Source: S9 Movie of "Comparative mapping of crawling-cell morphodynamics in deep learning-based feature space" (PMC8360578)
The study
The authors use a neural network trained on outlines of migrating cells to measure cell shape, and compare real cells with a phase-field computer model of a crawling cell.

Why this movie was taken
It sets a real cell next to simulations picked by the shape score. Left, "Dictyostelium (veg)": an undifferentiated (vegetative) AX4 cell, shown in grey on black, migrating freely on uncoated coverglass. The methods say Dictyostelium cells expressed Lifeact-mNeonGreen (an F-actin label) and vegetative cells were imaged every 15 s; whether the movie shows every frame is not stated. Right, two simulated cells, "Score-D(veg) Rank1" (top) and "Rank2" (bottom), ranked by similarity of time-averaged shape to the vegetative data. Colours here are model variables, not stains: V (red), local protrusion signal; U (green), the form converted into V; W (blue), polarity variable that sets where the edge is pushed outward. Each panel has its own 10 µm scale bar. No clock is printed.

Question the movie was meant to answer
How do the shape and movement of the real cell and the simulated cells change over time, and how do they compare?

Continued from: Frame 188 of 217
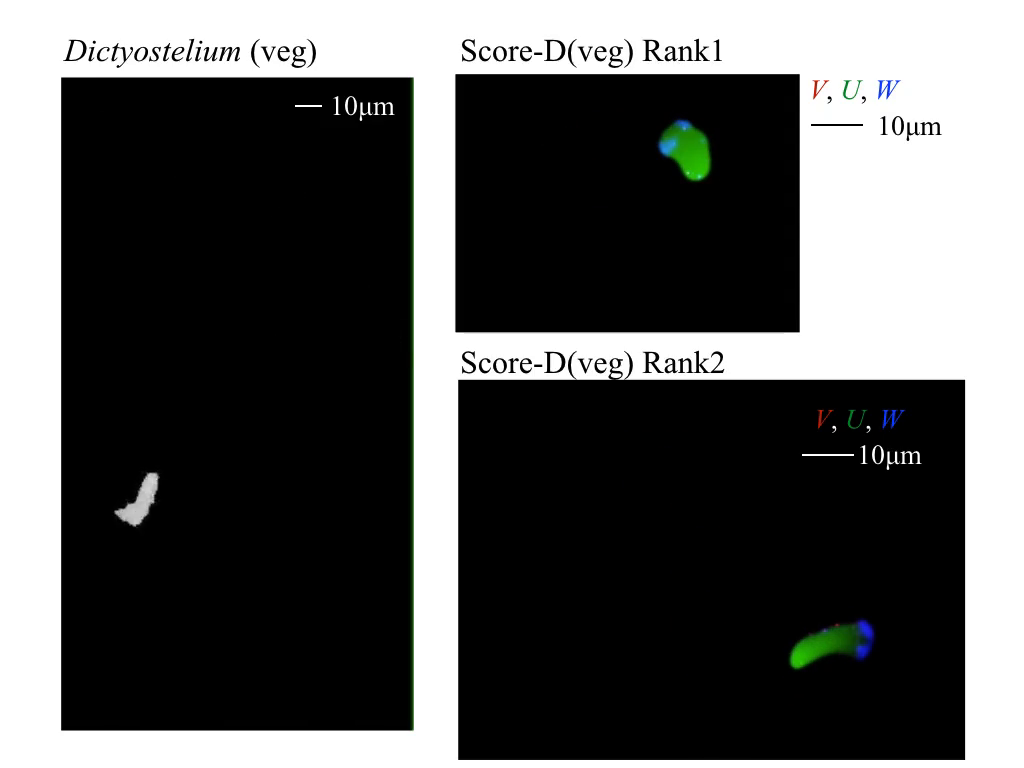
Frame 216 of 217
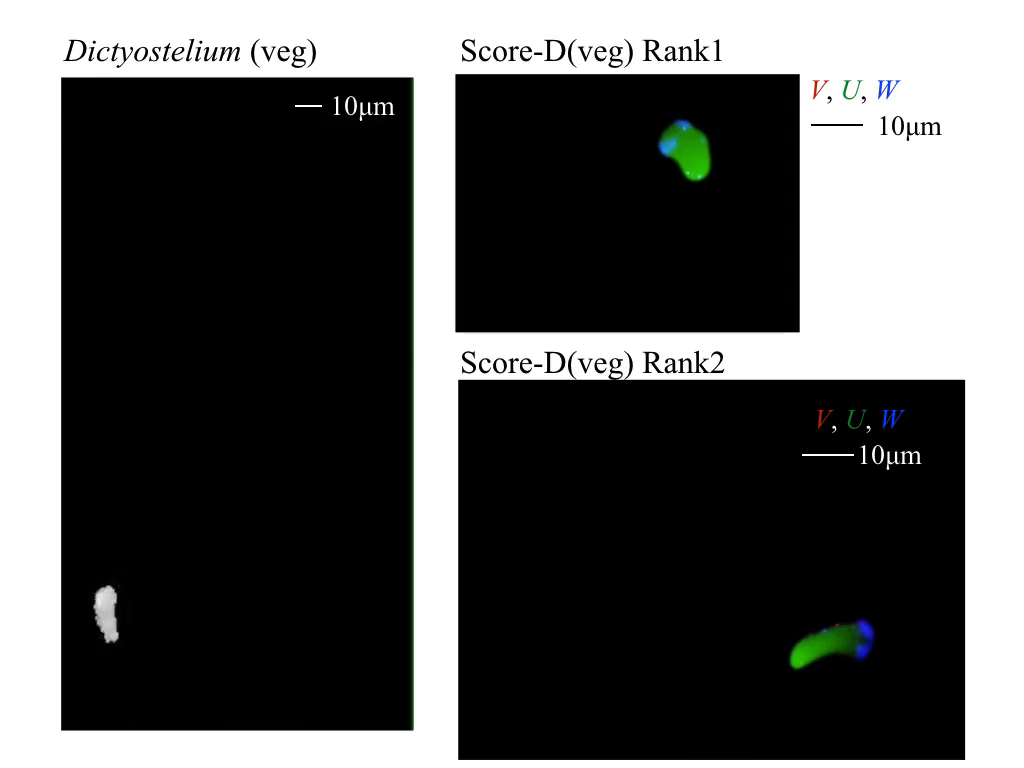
The real cell travels about 43 µm net, first by small side shifts of its front and then by stalling and building a new one. The pointed corner noted earlier does not start a lasting turn: it shrinks during a many-cornered stage, and the cell becomes a rod about 20 µm long heading slightly away from it. A flank arm then grows beside the leading tip, and the two give way to one broad front angled toward the arm's side. The narrow rear is drawn in and the cell contracts to a nearly round form about 14 µm across that almost stops. A narrow, dimmer lobe then pushes out, about 30° to the opposite side of the last heading, and the body fills it to become a rod about 22 µm long. The lobe is probably dimmer because it is thinner than the body it drains. This zigzag probably reflects Ras/PI3K and Arp2/3 activity renewed near the existing front, and then restarted after rounding, with contraction clearing the rear.

Both simulations stay frozen. While running, they reproduced the forks, bends and contests between fronts, but moved less per movie frame. That gap cannot be read as a speed difference without a shared clock, since each real image is also held for two frames.

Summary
A vegetative *Dictyostelium* cell crawls by protruding at one front and withdrawing its rear. In other studies, Ras activity drives branched actin at the front while a myosin II cortex resists protrusion elsewhere (PMC7465517); the nearly even Lifeact signal here shows neither. There is no clock, and each real-cell image is held for two movie frames, so 217 frames hold 109 images: about 27 min if every 15 s image is shown.

The real cell repeatedly replaced its front. Its lead forked by frame 34, flank pseudopods turned it by about 60° at frame 42 and roughly a right angle at frame 66, and it ran fastest before frame 96. It turned sharply at frame 106, then made longer runs broken by stalls, ending about 181 µm from its start after a path of about 328 µm. That is about 12 µm/min at 15 s per image, above the roughly 8 µm/min reported for vegetative cells starved for 1 h (PMC2729374), and half that if every second image was used.

The Rank1 simulation broke symmetry by frame 10, held one W cap by frame 27, then went through repeated cap splitting and loss. The Rank2 simulation began polarised and bent as W slid or divided. Rank2 stopped changing at frame 127 and Rank1 at frame 133, probably because playback ended.

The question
The movie answers this partly. All three cells shift between rods, bends, multi-cornered shapes and compact forms as rival fronts arise and one wins, and their mean elongation is alike, about 2. The match is closest at frame 81, where a side front takes over in each. In the simulations, W shows where the edge is pushed; in the real cell the cause is inferred.

Differences remain. The simulated margins are smoother and Rank1 is less indented, and opposed W caps sometimes stall the simulations (frame 42, Rank1). Rank1 loops back to about 6 µm from its start and Rank2 moves about 60 µm net, but they stop earlier and share no clock with the cell, so speeds cannot be compared. One real cell and two selected simulations cannot establish general agreement.

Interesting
1. The real cell's heading outlasts its individual lobes, which come and go within a few images. The mean direction correlation is about 0.7 after 8 images and 0.4 after 20, or 2 and 5 min at 15 s per image. Turns over four-image windows were as often to the same side as to the other, so strict left-right alternation does not explain it. In other work, a myosin-dependent polarity memory lasts about 2 min and is weak in vegetative cells (PMC7877599). This cell may be unusually polarised. Confidence is low from one track. The same measure in many cells, with and without myosin II, would test this.

2. Rival fronts slow the simulations but not clearly the real cell. Net progress per frame was about 0.7 µm with one W patch, against 0.3 (Rank1) and 0.5 (Rank2) with about two or more. The real cell, however, was not slower when lobed; it moved about 3.9 µm per image as a rod and 2.2 when compact. Its lobes may share one direction, or rounding may mark the loss of a front. Confidence is moderate for the measurements and low for the cause. Imaging active Ras or PIP3 would let true patch number be compared with speed.

3. Early advantage does not decide the winner. A later arm wins in the real cell (frame 59), and a dwindling W patch recovers in Rank2 (frame 114). The model sets a total amount of W, and in the companion movie varying it, cells with the lowest and highest totals appear as unpolarised discs, so its patches probably compete for a shared supply. Whether real fronts do is unknown. Confidence is moderate for the events, low for the mechanism. Optogenetic Ras activation of a losing pseudopod could test it.

